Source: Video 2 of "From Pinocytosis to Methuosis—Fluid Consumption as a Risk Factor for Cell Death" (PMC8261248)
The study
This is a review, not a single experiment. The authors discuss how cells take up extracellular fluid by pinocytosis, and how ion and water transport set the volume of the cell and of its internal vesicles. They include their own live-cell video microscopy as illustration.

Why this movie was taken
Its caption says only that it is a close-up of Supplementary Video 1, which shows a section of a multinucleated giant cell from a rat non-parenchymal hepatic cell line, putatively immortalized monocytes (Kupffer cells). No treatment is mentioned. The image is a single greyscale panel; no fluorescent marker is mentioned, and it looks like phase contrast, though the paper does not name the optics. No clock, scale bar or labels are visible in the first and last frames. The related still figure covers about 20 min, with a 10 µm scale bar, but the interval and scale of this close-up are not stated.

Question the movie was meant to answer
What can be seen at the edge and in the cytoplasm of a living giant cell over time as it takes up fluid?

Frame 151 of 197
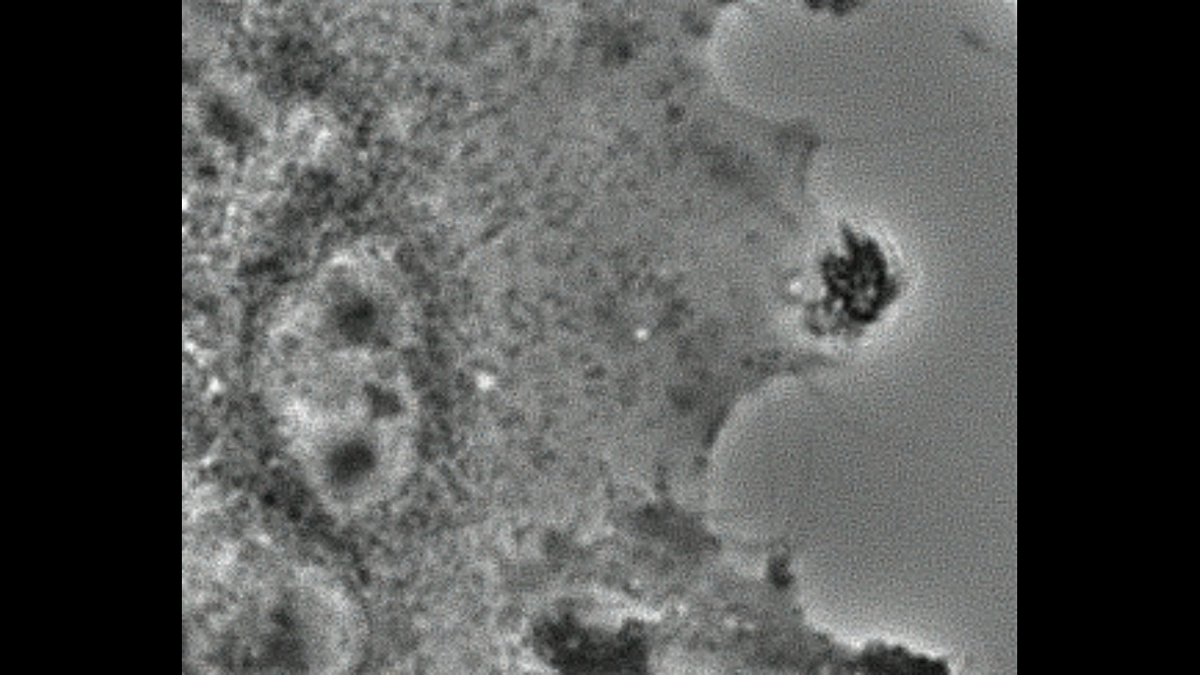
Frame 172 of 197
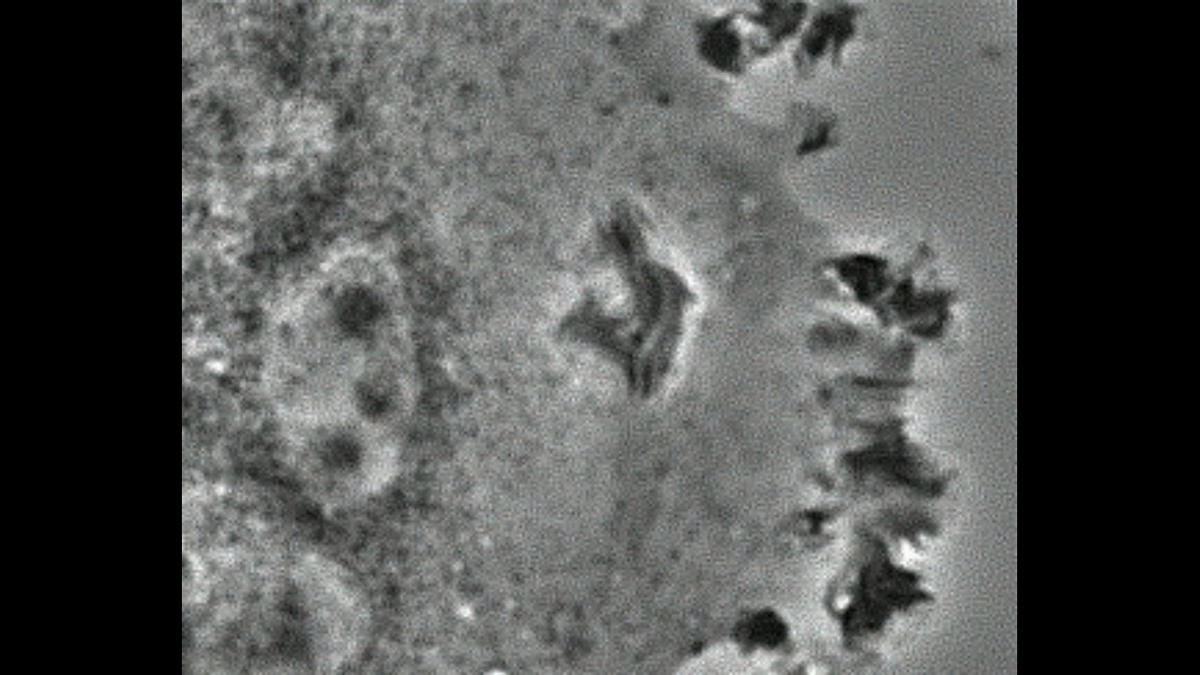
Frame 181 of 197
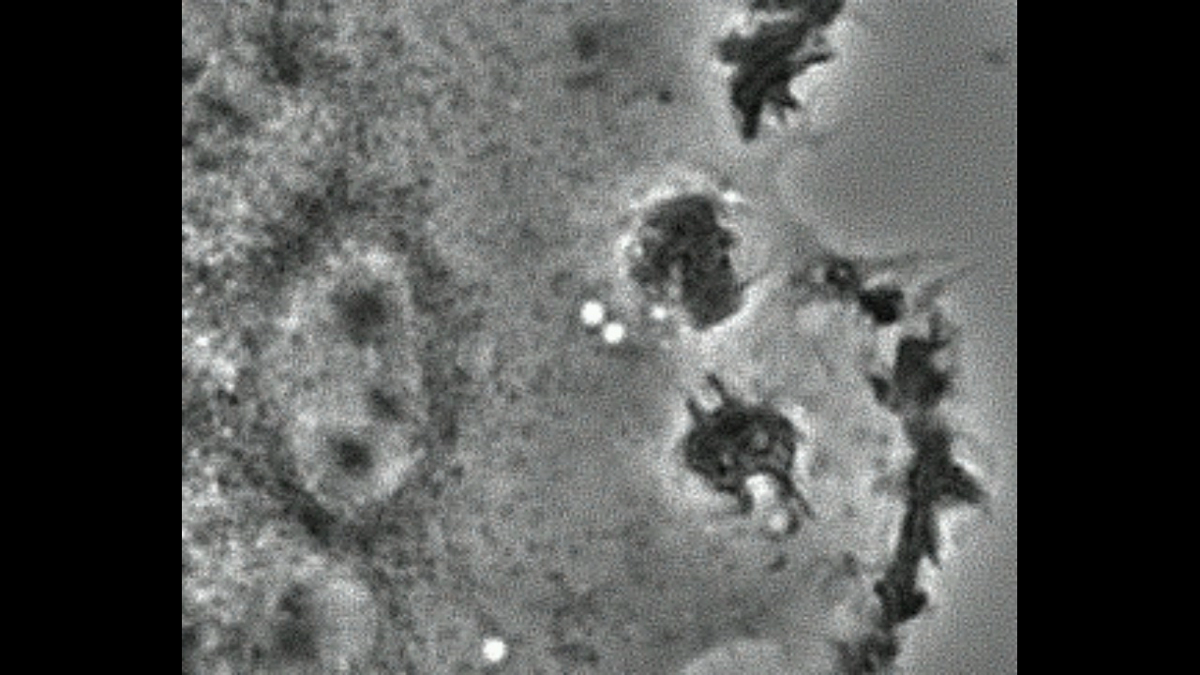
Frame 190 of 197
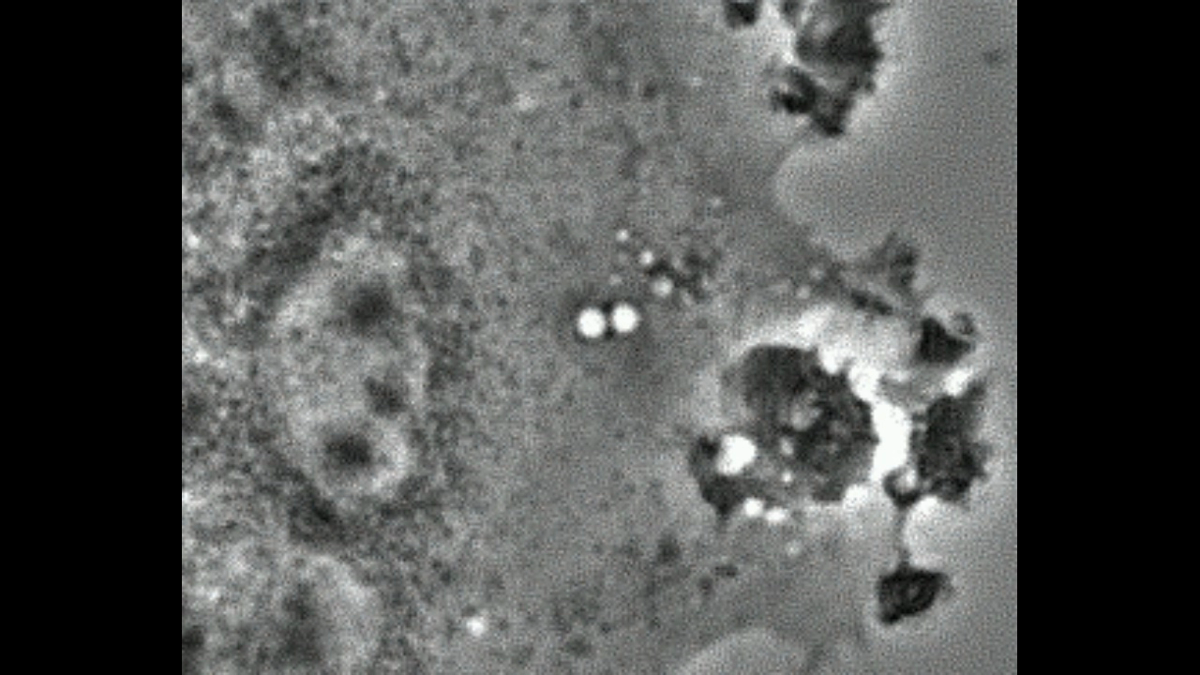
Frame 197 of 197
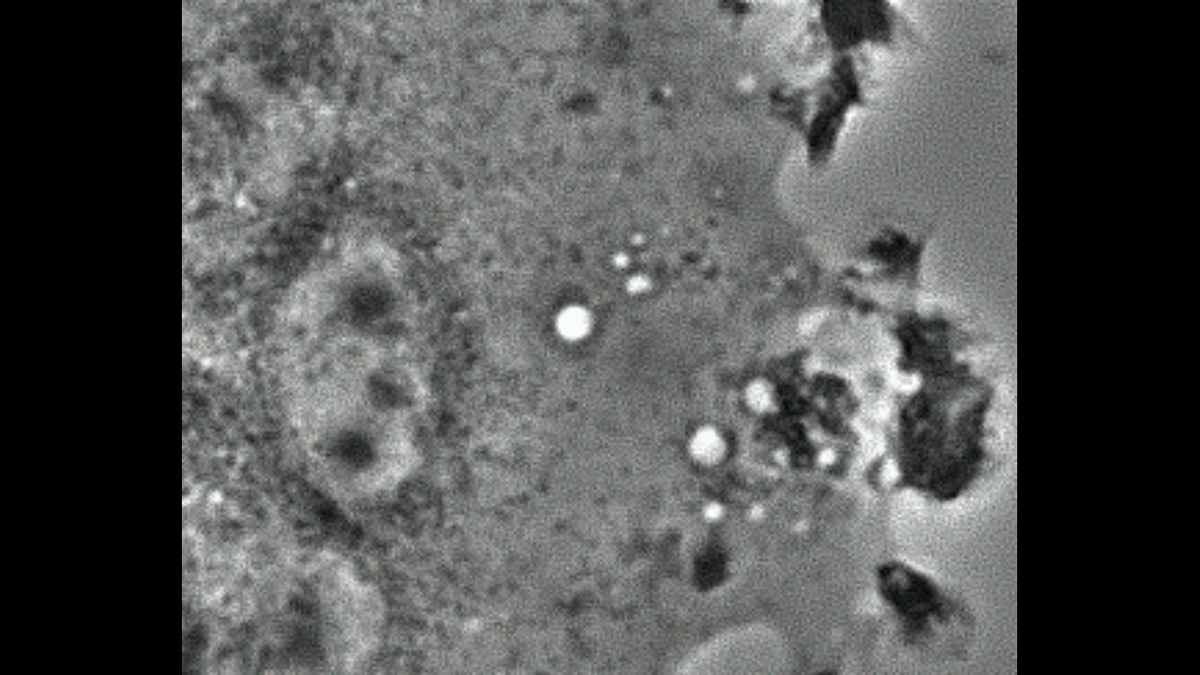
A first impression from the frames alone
Separate spikes appear first, then a spiked, webbed dorsal ruffle that releases vacuoles. In frame 180 a few separate dark spikes surround a clear patch. In the next image (181) the same place holds a compact ruffle with straight spikes and an open-looking cup. By 190-197 this ruffle leaves several round vacuoles. Webs with concave edges between stiff points are also seen at the margin (24). This order suggests that ribs form first and membrane is then drawn up between them, as in the 'tent-pole' ruffles described in other macrophages. If so, a multinucleated giant cell uses a spike-templated route for large fluid gulps. Actin is not labelled and steps between images are missing.

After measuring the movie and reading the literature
One surface ruffle was preceded by short spikes
In 1 of 33 hand-picked ruffles on one giant macrophage-like cell, a group of short dark spikes was clearly seen a minute before the ruffle, but most ruffles lacked this and one picture a minute cannot show whether spikes build ruffles.

A giant macrophage-like cell drinks by throwing up membrane ruffles that collapse into bright fluid vacuoles. The first reader proposed that one ruffle was built on spikes that came first, like a tent on poles.

The tests that matter most could not be run, or went against it. Pictures are about one minute apart: the 197 frames hold only 44 different images, timed by matching Figure 1. Whether a veil climbed between spikes was never recorded, and actin is unlabelled. Among 33 isolated, hand-picked ruffle onsets on the same cell, only the claimed one had clear separate spikes a picture earlier. By automatic count two to four of 33 had three or more spots, depending on search radius; twelve had none and sixteen just one at the smallest radius. Searching forwards, clusters of three or more spots were followed by a ruffle no more often than one or two spots: 1.2% against 1.3% and 2.0%, with 0.16% for bare sheet. Only 3 of 271 clusters led to a ruffle. That detector also catches granules, so it is a weak test of true spikes.

What is seen is one ordered event. In image 40 (frames 177-180) three strong dark rods or dots, about 1-2 um long, and a weaker fourth sit on the thin sheet. They are absent in the two images before. In image 41 a ruffle of about 25 um2 with straight spikes and a notch occupies the same place, its centre about 0.6 um away. Chance overlap is unlikely but not excluded, since this event was picked afterwards and its spots are not the darkest in the recording.

In the sharper close-up, five onsets were preceded by a wedge, nothing, a dot, a concave triangle and the spikes. The fairest reading is varied ruffling in which separate spikes are one occasional early appearance. That spikes cause the ruffle is untested.

The vacuoles are also less certain than stated: by image 43 a larger neighbouring ruffle has appeared, so their parentage is partly inferred.

The source review reports ruffles producing pinosomes, but I found no spikes or tent poles in its text or figures. Elsewhere the idea is established: tent-pole ruffles in LPS-activated RAW 264.7 cells, on a continuum with ordinary ruffles, not seen in primary macrophages, while Rac1 alone can raise ruffles without a template. What remains is one possible example in one giant cell. Imaging every 1-2 seconds with membrane and actin labels would decide it.

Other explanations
1) True tent-pole ruffle, veil raised between pre-formed filopodia: about 15%. For: separate spikes, same site, later straight spikes and notch. Against: 1 of 33 onsets by eye; forward test negative; no image shows a veil rising between identified poles or poles twisting shut; no actin label.
2) Spikes are the first visible peaks of a ragged low ruffle whose veil is invisible in phase contrast: about 15%. For: other precursors are single patches or a concave triangle. Against: the rods look discrete, with normal-looking cytoplasm between.
3) Coincidence of surface spikes or granules and a later ruffle: about 10%, raised after a check. For: 271 clusters in the recording, only 3 followed by ruffles, and the event was chosen after the fact. Against: the rods are absent one and two images earlier, are elongated, and lie under 1 um from the ruffle centre.
4) Image artefact from repeated frames or drift: not supported; the structures differ between distinct images and the shift is about 6 px. Repetition only lowers time resolution.

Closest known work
Nearest opened: PMC8355319, lattice light-sheet imaging of macrophage ruffles. It describes the Condon et al. 2018 tent-pole report (filopodial spikes, veil between, LPS-activated RAW 264.7), sees matching extensions in RAW 264.7 but not in bone-marrow or fetal-liver macrophages, and finds about 88% of macropinosomes formed by ruffle collision. Same: spikes with ruffles. Differs: 3D labels, other macrophages; it argues tent poles are dispensable.
PMC8375126 (opened): tent-pole ruffles are filopodia embedded in ruffles, on a continuum with wave-like ruffles.
PMC11507850 (opened): review stating tent poles extend first and a veil then forms, in LPS-treated RAW264.7.
PMC8042924 (opened): Rac1-driven dorsal ruffles can form without a template; punctate structures appear and lengthen.
PMC4675895 (opened): macrophage-derived giant cells ruffle extensively; no spike-first order in passages read.
Condon et al. 2018 itself was not found and is known only through these papers. Left as new: at most one possible, unproved example in one multinucleated Kupffer-like cell.

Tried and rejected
Reading frames 180 and 181 as consecutive: they are about 60 s apart. A first onset search with a tight radius missed known ruffles near the margin, so it was widened and its 143 candidates viewed. The spot count was checked on the claimed event as positive control: 3 spots at thresholds 18-30 but only 2 at 35, and none in the two images before. Spike-first as a rule failed: 1 of 33 by eye. Spikes as a predictor failed: three or more spots were followed by a ruffle no more often than one or two. A wider radius raised the count to 4 of 33 but also added control-time hits. My earlier claim that the cluster stands clear of background granularity was withdrawn after checks. Limits: onsets hand-picked by one observer, in a view four times coarser than the close-up; the spot detector also catches granules and margin texture, so the forward test is a weak test of spikes proper. Assigning all vacuoles in 190-197 to this ruffle was rejected. Order was not tested for the marginal webs in frame 24.

